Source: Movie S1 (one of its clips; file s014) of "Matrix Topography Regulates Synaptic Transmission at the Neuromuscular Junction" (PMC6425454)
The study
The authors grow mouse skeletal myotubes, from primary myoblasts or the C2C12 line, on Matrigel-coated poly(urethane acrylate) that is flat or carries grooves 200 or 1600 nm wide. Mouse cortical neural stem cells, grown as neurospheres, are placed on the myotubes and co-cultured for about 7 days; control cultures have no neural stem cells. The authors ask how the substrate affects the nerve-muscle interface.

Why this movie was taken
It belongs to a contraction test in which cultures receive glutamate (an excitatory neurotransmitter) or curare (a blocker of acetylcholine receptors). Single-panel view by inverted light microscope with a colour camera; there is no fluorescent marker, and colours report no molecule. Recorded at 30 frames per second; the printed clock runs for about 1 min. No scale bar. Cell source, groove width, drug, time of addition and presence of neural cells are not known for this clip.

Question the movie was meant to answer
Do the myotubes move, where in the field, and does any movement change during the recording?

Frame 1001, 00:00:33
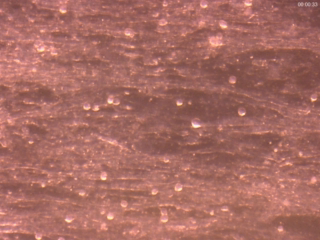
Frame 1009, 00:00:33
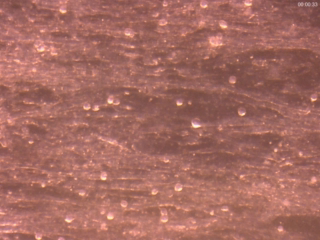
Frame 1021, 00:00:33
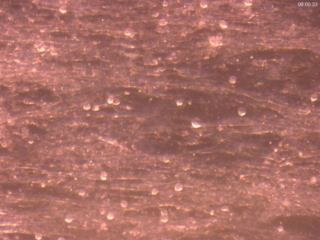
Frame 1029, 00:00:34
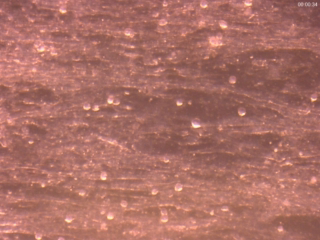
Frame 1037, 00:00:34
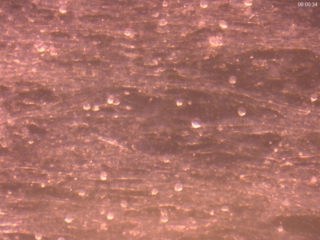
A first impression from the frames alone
A quiet muscle patch changes within about a second of a medium disturbance into a held shortening with beats, and does not relax before the clip ends. The frames show about half a minute of rest, displaced loose bodies at about 33 s, then a shift along the fibre axis from about 34 s that persists to the end. The earlier measurements add small shared back-and-forth movements on top. Established knowledge: a single twitch relaxes within a fraction of a second, and sustained agonist often desensitises nicotinic and AMPA-type receptors. Inference: a response held for about 26 s suggests continued repetitive firing, lasting depolarisation or slowed calcium removal, and not one pulse of transmitter. Active shortening is likely, but force, calcium and drug identity are unknown.

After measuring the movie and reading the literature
Quiet muscle cells shift and stay shifted
In one clip, about half a minute in and just as liquid seems to be added, two patches of still muscle fibres slide lengthwise in opposite directions within about two seconds and stay shifted to the end, and one of the two also begins to beat; what caused it is untested, and the culture may contain no nerve cells.

The cause of this event cannot be tested with these files: there is no medium-only addition, no calcium signal, no washout and no faster recording. What follows separates what is seen from what is inferred.

Seen, in one clip and after one disturbance: for half a minute the fibres of two patches lie still. From 31 to 33.5 s the field darkens, as if a hand or pipette crossed the light, and a loose bright body appears at about 33.6-34 s. The fibres do not move along their axis while it is dark. As the light returns, fibres at lower right slide by about 0.4 px, up to about 1 px locally, half of it by 34.2 s and 90 % by 35.5 s. Fibres at upper left slide the other way by 0.2 px. Both creep on and do not relax before the end. The changed area is 0 % in two null comparisons and 18-20 % afterwards. New beats appear in one of the two patches, with jitter up 2.6- and 5-fold in its two strips, which are not in step with each other. With about three distinct images per second, the beat rate is unknown and a steady contracture cannot be told from fused twitches.

Inferred: active shortening at lower right, about 70 %; at upper left only about 50 %, because it barely beats and also moves sideways by 0.14 px. The centre shifts across the axis by 0.07 px, so a small field-wide effect is present. Passive displacement or partial detachment remains the main rival, about 25 %: s013 shows a lasting retraction after its disturbance, s016 a sudden image step and s015 a weak local one.

Repetition is poor. None of eight other clips shows a held step with new beats, and none of five in the same file group has a comparable broad step. Conditions differ and are unknown, so these are not true controls.

File order and clip lengths suggest that the movie belongs to the cultures without neural cells of Figure S6, but the alignment seen does not follow the order of Table 1, and no caption confirms it. Nerve-released transmitter is therefore not shown, nor excluded.

The paper neither reports nor plots a held shift; its count of positive displacement steps in initially active regions would miss one. The nearest paper opened describes glutamate-started twitching with incomplete return to baseline in nerve-muscle rings. What is left as new is one unreplicated example of a step held about 26 s.

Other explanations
1. Passive displacement or partial detachment by flow, left in place, possibly with beating started separately: about 25 %. For: coincides with the disturbance, persists; s013 lasting retraction; s016 image step and s015 weak local step; sideways part at upper left. Against: opposite directions, 1-2 s rise, creep, beats in the same strips.
2. Focus, drift or meniscus refraction: under 5 % for the patches, though it may supply the small field-wide +0.07 px. Against: no step during darkness, sharpness unchanged.
3. Codec or repeated frames: under 2 %; null comparisons give 0 %.
Triggers, if active: direct solution, mechanical or thermal effect on muscle about 50 %; nerve-driven response to glutamate about 20 %; coincidence or other about 30 %. None tested.

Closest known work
Nearest, PMC6444989 (opened): rings with motor neurons; 200-400 uM glutamate starts twitching, 1.08 to 1.33 per second, with smaller twitches explained by less time to return to baseline tension; curare stops them. Same: drug-started onset, incomplete return to baseline. Left as new: a step held 26 s with separate beats after an unknown addition, in one clip.
PMC10427763 (opened): tetanus-like twitching of some light-trained cultured myotubes. Differs: light-paced.
PMC4605379 (opened): curare lowers twitch frequency and force only in co-cultures. Differs: no held step in passages read.
PMC3534077, PMC4802540 (listing only): electrically evoked C2C12 contraction; acetylcholine and caffeine effects on C2C12.
Agonist or potassium contracture of muscle is established knowledge.

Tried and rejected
Drift, focus and light change as the source of the step. Repeated frames as source of beats: duplicates removed, three of four still boxes flat, one beats with the patch. s015 lower-right step: one block falls by about 0.7 px at 33-35 s but sits on an edge spot; region averages only -0.05 to -0.17 px, so not counted as a repeat but kept as a weak counter-example. End of beats in s015 in one block not upheld by strip averages. Shared beats across the whole patch: rejected, r = 0.09 between strips. Beat frequency not given (aliasing). s013 could not be shown in the viewer and was drawn by script. Searches for direct glutamate action or mechanosensitive contraction in myotubes gave no direct match. No medium-only clip was found among those seen; 15 of the 23 other clips were not seen.

